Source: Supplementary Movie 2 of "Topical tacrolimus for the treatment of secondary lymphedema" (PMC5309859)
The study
The authors test tacrolimus, an anti-T-cell drug applied to the skin as an ointment, in mouse models of surgical lymphatic injury (tail surgery and popliteal lymph node dissection, PLND), and examine swelling, inflammation and lymphatic function.

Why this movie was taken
It covers animals without PLND (anaesthesia only, no surgery), to look at the drug in uninjured limbs. The mice are adult female C57BL/6J. Left panel, labelled Control: vehicle (petroleum jelly). Right panel, labelled Tacrolimus: topical 0.1% tacrolimus. The caption gives 4 weeks. This is near-infrared lymphangiography, shown in greyscale: indocyanine green (ICG) dye is injected into the skin of the web space of the dorsal hindlimb, and bright signal is ICG, including dye carried in the collecting lymphatic vessels. The authors measure pumping as background-subtracted brightness over time in a region over the dominant collecting vessel. Time lapse, played at 60x normal speed; no clock or scale bar is visible, and the real duration is not stated.

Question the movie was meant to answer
How do the hindlimb collecting lymphatic vessels contract, with and without topical tacrolimus, when there has been no surgery?

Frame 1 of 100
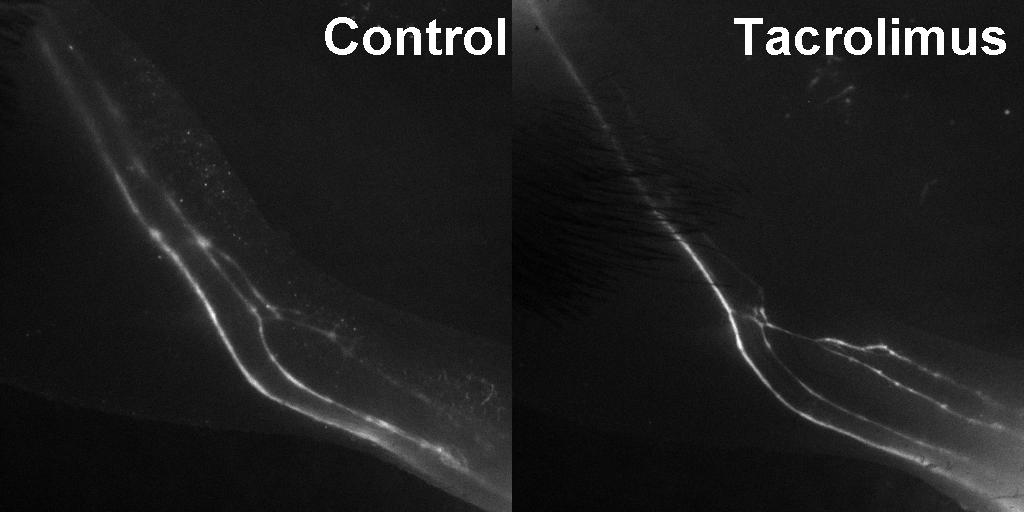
In both hindlimbs, collecting lymphatic vessels are already carrying ICG from the injected foot up the leg. Dye placed in the web-space skin binds interstitial protein, enters blind-ended lymphatic capillaries and drains into these collectors. From other work, each collector is a chain of lymphangions, segments wrapped in contractile lymphatic muscle and separated by one-way valves. Pacemaker depolarisations bring calcium into the muscle, the segment squeezes, and its bolus passes to the next. Nitric oxide from the endothelium and from inflammatory cells tunes this rhythm. Tacrolimus blocks calcineurin and so T-cell activation; without surgery there should be little inflammation to suppress, so these limbs test whether the drug itself alters baseline pumping.

Each limb has a dominant collector with a thinner one running beside it, and finer branches join them higher up the leg. Dye is confined mostly to narrow, continuous tracks, with no broad dermal backflow, as expected of intact drainage. In the treated limb, the side branches are beaded, probably where lymph collects in lymphangions or around valves. Hair shades the upper collector there, so its dimness need not mean less lymph. One frame cannot show contraction; that needs brightness rising and falling along the vessels.

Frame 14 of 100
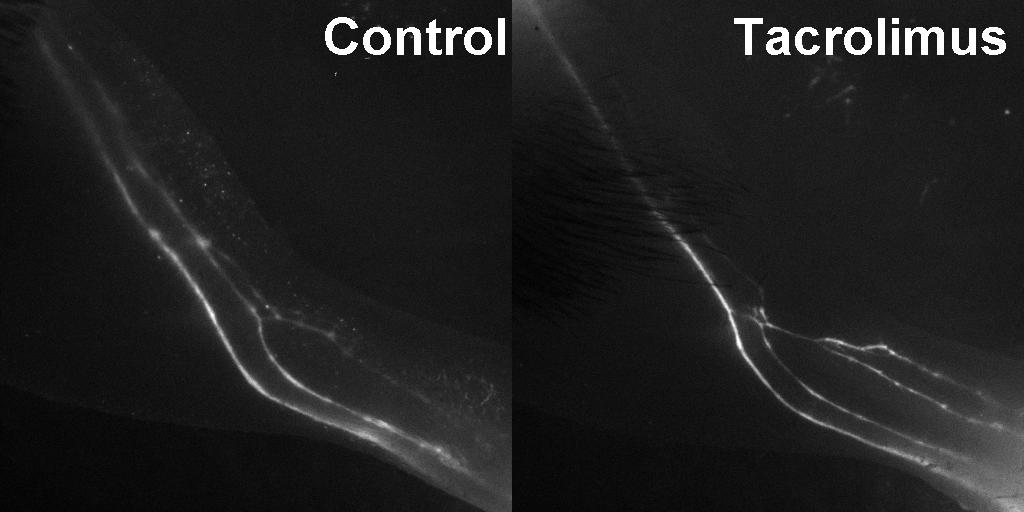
Both limbs' dominant collectors are beating. Above its bright swelling, the control vessel loses about a third of its dye within a frame or two, by frames 4, 9 and 14, and refills over the next three or so frames. Quick loss and slower recovery fit lymphatic muscle squeezing, then relaxing, and a change in illumination would not stop at one point on a vessel. The swelling stays put and the segment below stays full, so a valve or junction probably lies there. The neighbouring collector's upper course pulses too, brightest around the moments the dominant one empties. One arm of the small loop below its branch point loses more dye than the parallel arm, so lymph probably favours the latter for now.

The tacrolimus limb's upper collector empties at frames 3, 8 and 11, and more weakly at 5, refilling within a frame or two. Its thin collector is filling backwards: dye-rich lymph advances from the branch cluster toward the foot, about doubling the brightness behind its front. At frame 11 the stretch beside the cluster empties as the next stretch toward the foot gains dye, so a squeeze probably pushes lymph that way past open, leaky or absent valves. The lower beaded branch also empties at frames 7 and 11 while its beads keep their sites.

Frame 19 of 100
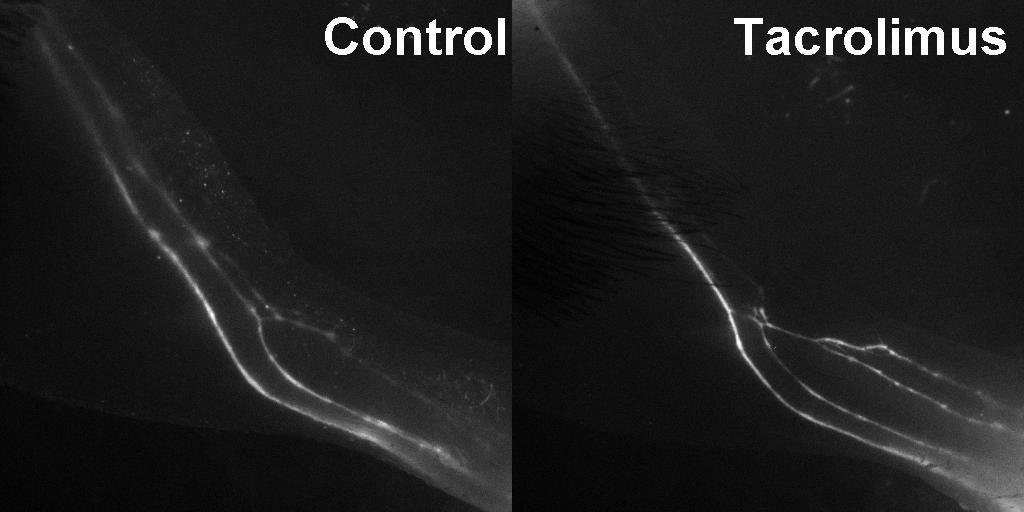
Both limbs complete a beat in this short interval. The control limb's dominant collector refills above its pooled swelling until frame 17, loses about 40% of its dye in a single step at frame 18, and is already refilling at 19. The segment below the swelling hardly changes, again as expected if a valve or junction separates two pumping units.

The tacrolimus limb's upper collector drops to under half at frame 17 and is full again one frame later. The stretch below brightens in the same frame, so lymph may back up there while the segment above is squeezed, or the two segments may simply alternate. One frame earlier, the link, the branch cluster, the lower beaded branch and the top of the thin collector empty together, so a separate unit is beating on its own schedule. Beads keep their places, which fits fixed sites such as valves.

The thin collector goes on filling from the cluster toward the foot. These treated beats last only one frame, so sampling this sparse could miss others.

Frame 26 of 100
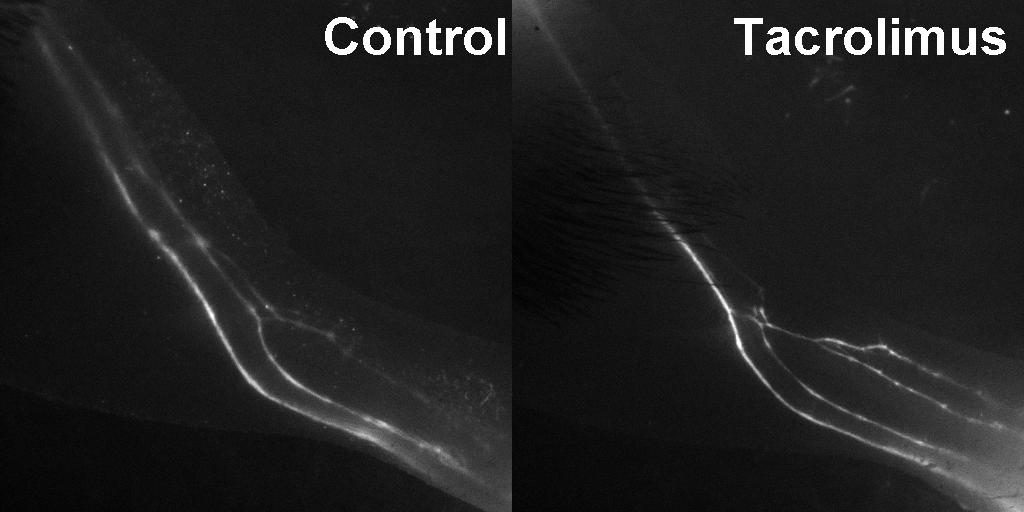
Both limbs keep pumping. The control limb's dominant collector is full above its pooled swelling at frame 21, loses over a third of its dye by 23, and is full again by 26. The interval therefore starts and ends with little net change although a whole ejection and refill lies inside it.

The tacrolimus limb's upper collector halves its dye at frame 22, recovers by 24, then empties again toward 26. The hair stays put and the lower stretch brightens slightly at each loss, so movement or shading is a poor explanation. A second unit empties at frame 24: the branch cluster, the link, the lower beaded branch and the top of the thin collector lose dye together, while the thin collector's next stretch toward the foot gains it. The brighter upper side branch dims for a single frame straight afterwards.

The dye front in the thin collector continues toward the foot, past the middle of its course. This vessel is therefore being loaded backwards from the cluster, with no sign of a supply rising from the foot. The probable cause is squeezing by the branch unit into a collector whose valves do not hold, although progressive distension from a raised pressure above could look alike.

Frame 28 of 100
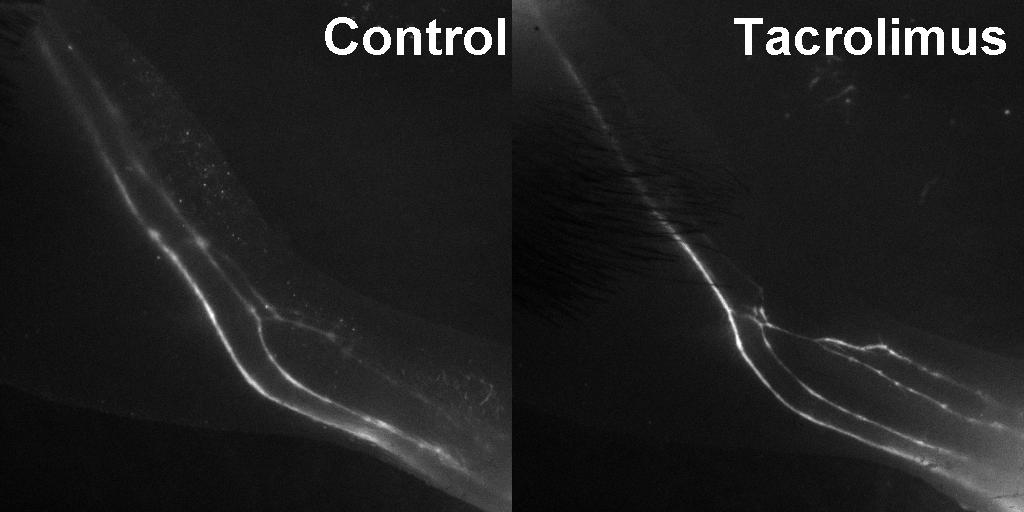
The control limb's dominant collector ejects lymph again, losing over a third of its dye above the pooled swelling at frame 27 and beginning to refill at 28. The full segment below is steady, so the same unit above the swelling is beating at the rhythm seen so far, about every four or five frames.

In the tacrolimus limb, the upper collector does the reverse and refills after its emptying at frame 26, nearly doubling its dye by 28. The lower beaded branch and the link then empty at frame 28. The loss is large and confined to that branch, so it is a local beat and not flicker; the beads stay where they were, and this time the branch cluster keeps its dye.

Dye-rich lymph has spread further along the thin collector toward the foot, which now looks brighter and more continuous over most of its visible length. Two limbs caught in opposite phases say nothing about treatment.

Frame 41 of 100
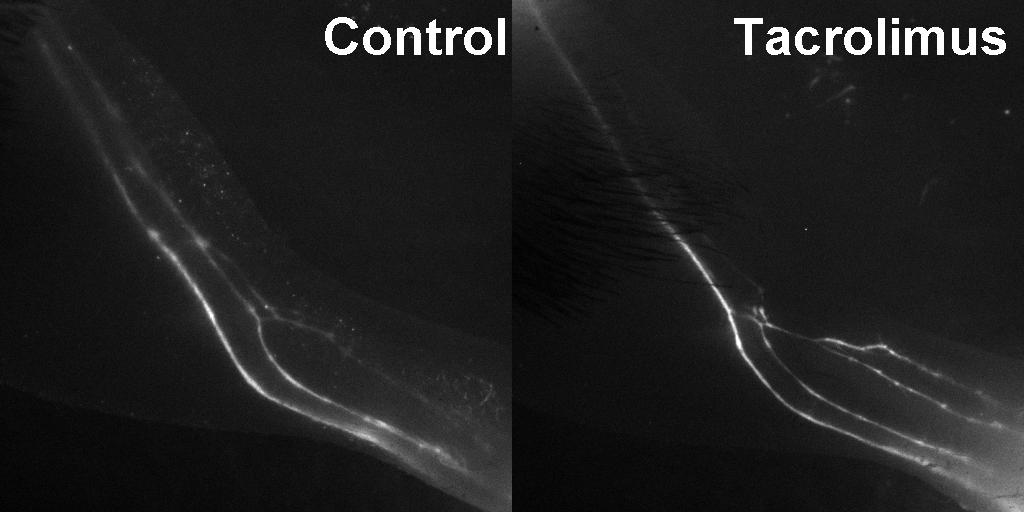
The control limb's dominant collector pumps less regularly than before. Above the pooled swelling it refills and stays full for several frames, drops by 40% at frame 35, recovers fully by 39, then empties to about half by 41. Earlier beats came every four or five frames; here the pause before frame 35 was eight. The lymphatic muscle may be receiving less stretch or a slower pacemaker drive, but the movie reports neither.

The tacrolimus limb's upper collector empties at frames 32, 36 and 40, losing about two-thirds of its dye each time and recovering within a frame or so. The lower stretch brightens as the upper one fades. The lower beaded branch and link beat too, notably at 35, 38 and 41; at 35 and 38 the branch cluster and the top of the thin collector join in, and at 35 the thin collector's next stretch toward the foot brightens.

The backward filling of the thin collector reaches the foot end of its visible course by about frame 32 and then holds. Dye stays within vessels in both limbs. Emptyings can be followed singly here, though brief ones between frames could still be missed.

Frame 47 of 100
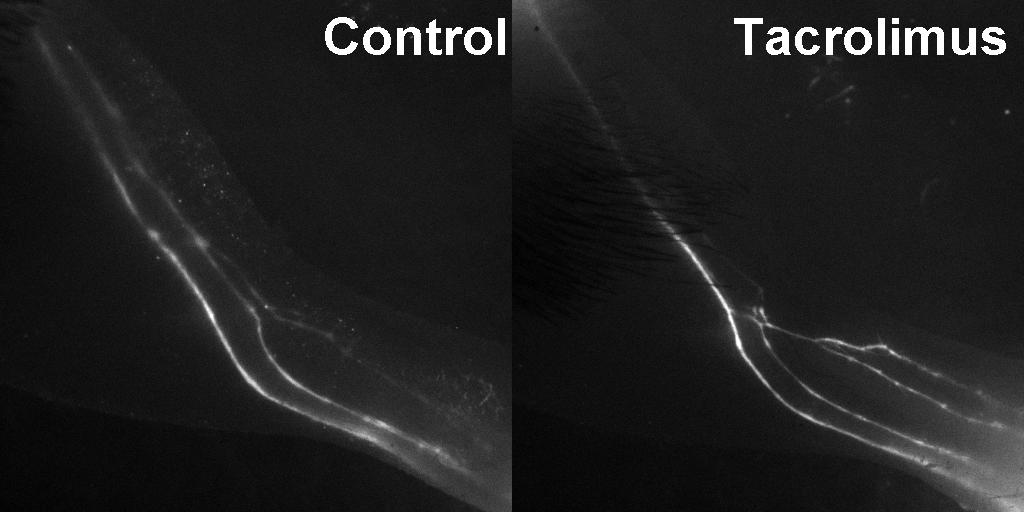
The control limb's dominant collector refills, empties and refills again above its pooled swelling. Dye in that stretch builds up by frame 43, falls by 40% at 44, then returns by the end, while the segment just below stays full. This repeats the earlier cycle at the same site, as rhythmic squeezing and refilling of the upper lymphangions would. The neighbouring collector does not copy it: its upper stretch brightens briefly around frame 43 and its fine stretch above the junction stays visible as the dominant one thins, so a limb-wide brightness change is unlikely.

The tacrolimus limb's upper collector empties twice, sharply at frame 43 with full recovery one frame later, then partially at 46 and 47, where the interval ends. The stretch nearer the branch cluster brightens at each loss. The lower beaded branch and its link empty around frames 43 and 44, but the cluster and the top of the thin collector now keep their dye, so the contracting unit there has become shorter than in its earlier beats. The limbs end at different filling stages, which reflects phase and says nothing about a drug effect on rate.

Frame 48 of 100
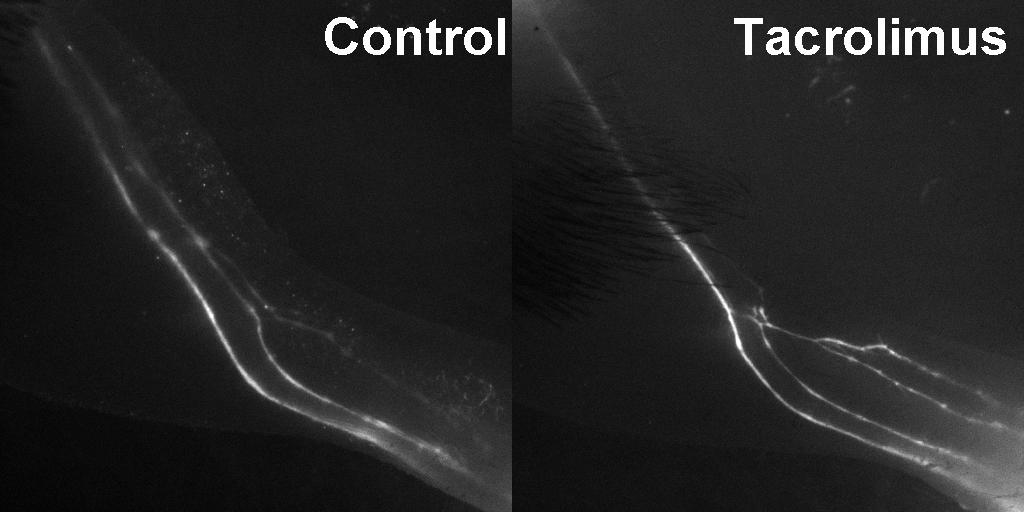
The tacrolimus limb's upper collector refills in this single-frame step after its partial emptying. Dye beneath and above the hair rises by about three-quarters relative to the tissue beside it, as relaxed lymphatic muscle would allow. The whole panel also brightens, including areas away from the vessels, which is a change in exposure or stray light and not dye leaking into tissue. That change cannot account for the refilling, because the full stretch just above the branch cluster does not gain contrast and even loses a little, as it would if it were the source of the lymph.

The thin collector and the beaded branches hold their pattern. The control limb's dominant collector is nearly full above its pooled swelling and gains only slightly, and its neighbour loses a little, so that limb is between visible emptyings.

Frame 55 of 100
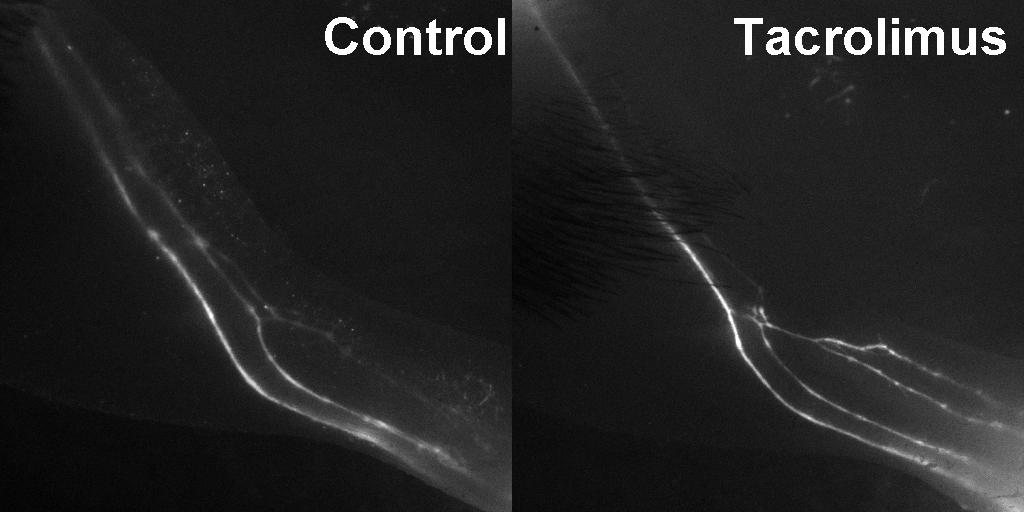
The tacrolimus limb's upper collector empties and refills repeatedly, as expected if its lymphatic muscle squeezes lymph onward and the segment then fills from below. Dye beneath and above the hair falls at frame 51, returns, falls to about 40% at 54 and mostly recovers by 55. The stretch just above the branch cluster brightens slightly at each loss, and the hair keeps its place, so limb movement or a panel-wide exposure shift explains these swings poorly.

The lower beaded branch and its link also empty, in one frame at 53, a frame before the main collector's second beat. That branch is a contractile vessel in its own right; only its beads are fixed.

The control limb's dominant collector stays full above its pooled swelling until frame 52, loses almost half its dye at 53, and is well into refilling by 55, while the segment below stays filled. Eight or nine frames have passed since its previous emptying, so its rhythm is slower than at the start of the movie. Swings in the treated vessel last only a frame or two, so some beats may still be missed between samples.

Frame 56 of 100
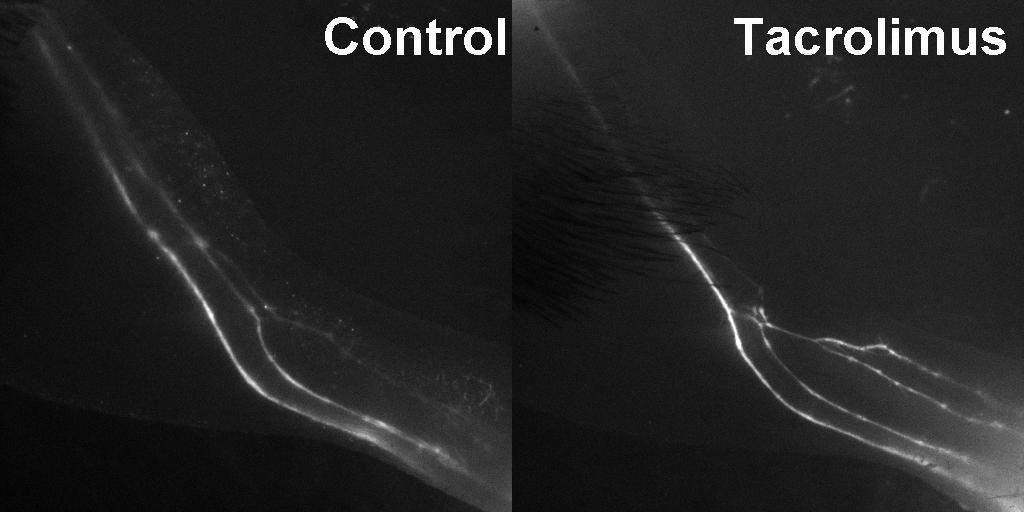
The tacrolimus limb's upper collector has emptied again within a single frame, probably because its lymphatic muscle squeezed and sent lymph up the leg. Dye fades by about a third beneath and above the hair, reversing the recovery at the end of the last interval, while the stretch just above the branch cluster brightens a little. The tissue near the foot, including skin between the vessels, brightens slightly over the same step. That diffuse rise is more likely exposure than leakage, and it cannot explain a vessel segment getting dimmer. A local loss of dye is therefore the better reading, although sparse sampling hides how the bolus moved.

The thin collector and beaded branches keep their pattern, so this emptying does not extend into the smaller tributaries, which beat on their own schedule. The control limb's dominant collector continues the refilling that began two frames ago above its pooled swelling. One limb emptying while the other fills reflects their independent phases and is not evidence that the drug changes pumping.

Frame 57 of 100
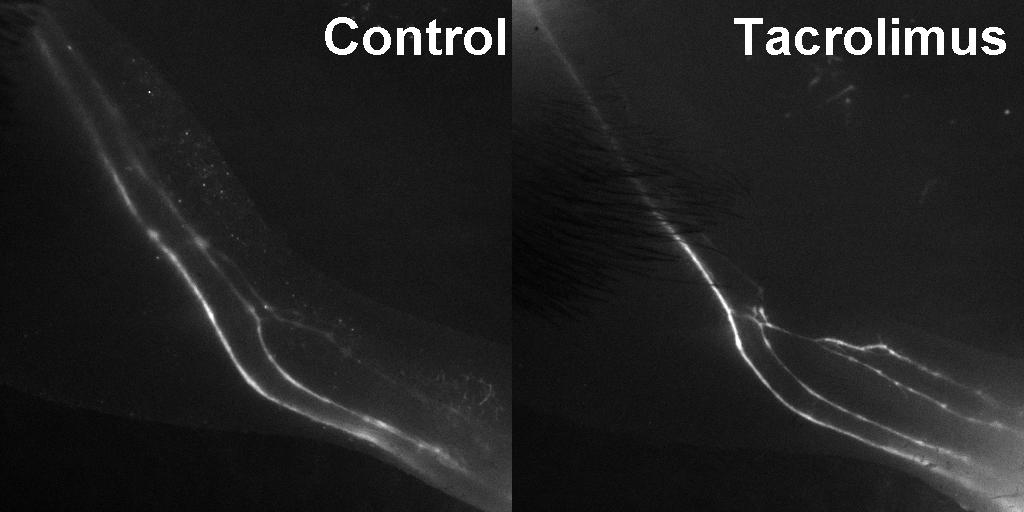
The tacrolimus limb's lower beaded branch contracts in this step. The link between the branch cluster and the fork loses about half its dye and the branch below the fork loses about a third, far more than the slight darkening of the surrounding tissue, while the beads hold their places. Its lymphatic muscle has probably squeezed lymph toward the cluster, which keeps its dye, as does the thin collector. This branch therefore beats separately from the main collector, which is doing the opposite.

The upper collector is starting to refill after the emptying in the last step. Dye beneath and above the hair recovers slightly, and the full stretch above the branch cluster, which dims a little, could be supplying it. The gain is small, so this is a tentative reading of diastolic filling, when lymphatic muscle relaxes.

The control limb's dominant collector adds a little more dye above its pooled swelling and is nearly full. This single step gives no basis for comparing pumping rates.

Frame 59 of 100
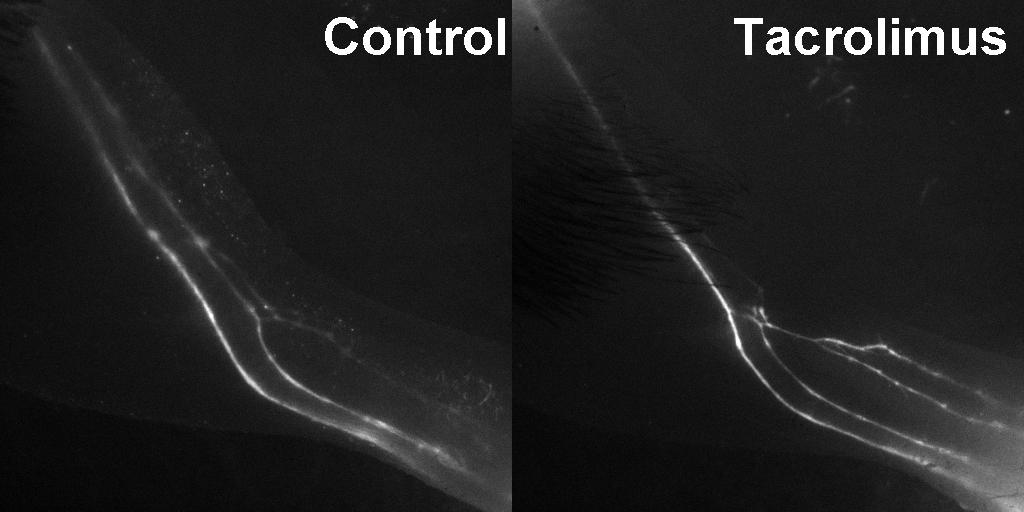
The tacrolimus limb is refilling at two sites. The link between the fork and the branch cluster, and the lower beaded branch below it, regain the dye they lost in their last contraction within one frame and hold it, so that beat was brief ejection followed by rapid filling. The beads again keep their places. The dominant collector's upper stretch also refills, beneath and above the hair, by frame 58 and stays well filled at 59. The stretch between the hair and the branch cluster becomes slightly fainter over the same frames, which fits lymph moving from it into the relaxed segment above.

In the control limb, the dominant collector is at its fullest above the pooled swelling and still gains slightly, while its neighbour's upper stretch brightens too. Both vessels are probably near the end of a filling phase. Neither limb ejects lymph visibly in these two steps.

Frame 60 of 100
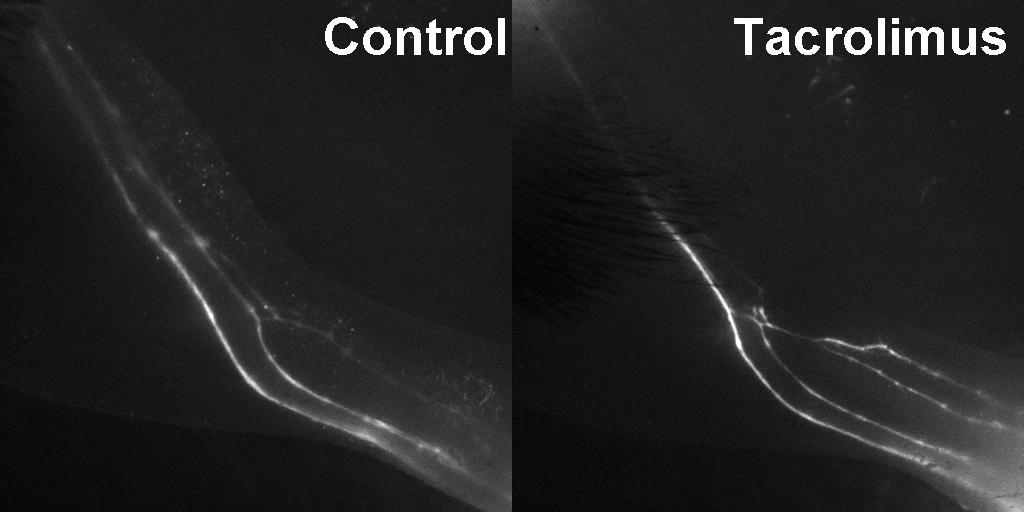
The dominant collectors of both limbs have emptied their upper stretches in the same single-frame step, probably because lymphatic muscle there squeezed and sent lymph up the leg. In the control limb, dye drops by about half from just above the pooled swelling to the top of the leg, while the segment below stays full and the neighbouring collector changes little. That supports a valve or junction at the swelling that keeps ejected lymph from falling back. The vessel was at its fullest one frame earlier, so the ejection is abrupt.

In the tacrolimus limb, dye falls by over half beneath and above the hair, and the stretch just above the branch cluster brightens by about a tenth. The lower beaded branch and its link empty in the same frame, although they often beat apart from the main collector. Both panels brighten slightly overall, which cannot explain losses confined to one part of a vessel. The two limbs belong to different animals, so their coincidence is chance, and one emptying in each says only that both can pump.

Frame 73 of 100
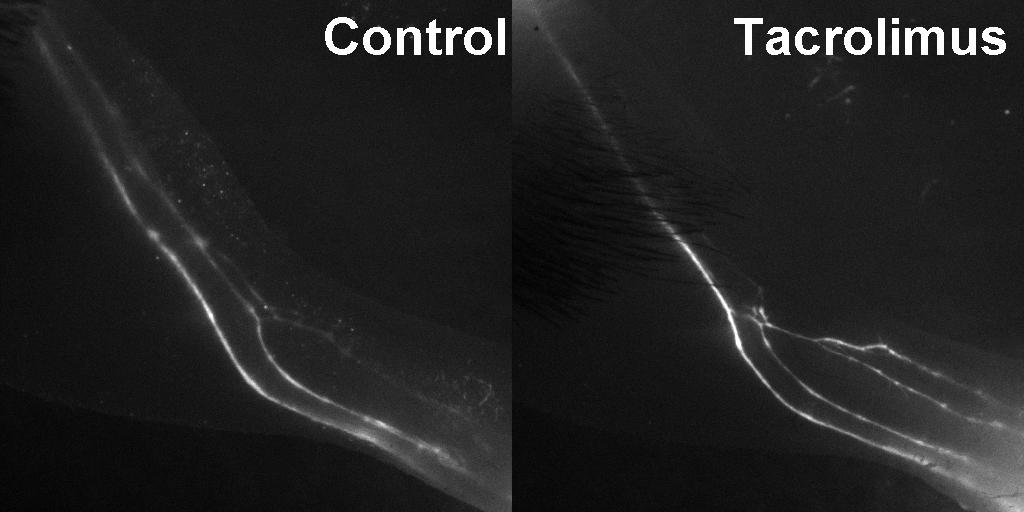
Both limbs go through further full beats here and end refilled. In the control limb, the dominant collector recovers above its pooled swelling by frame 63, empties again to about half by 65, then refills gradually over the next eight frames to a continuous line, while the segment below stays filled. Recovery at this same site again fits repeated ejection and refilling, and the long quiet refill continues the slowing of its rhythm.

The tacrolimus limb's upper collector beats faster. It refills at once after the last step, then empties at frames 65, 67, around 70 and at 72, returning each time within a frame or two. The stretch above the branch cluster brightens at each loss. The lower beaded branch and its link also empty repeatedly, on their own schedule, while their beads stay put and the cluster keeps its dye.

Both arms of the control limb's small side loop remain faintly filled, so lymph favours neither exclusively. The counts differ between limbs in this stretch, but one animal on each side cannot show that the drug is the reason.

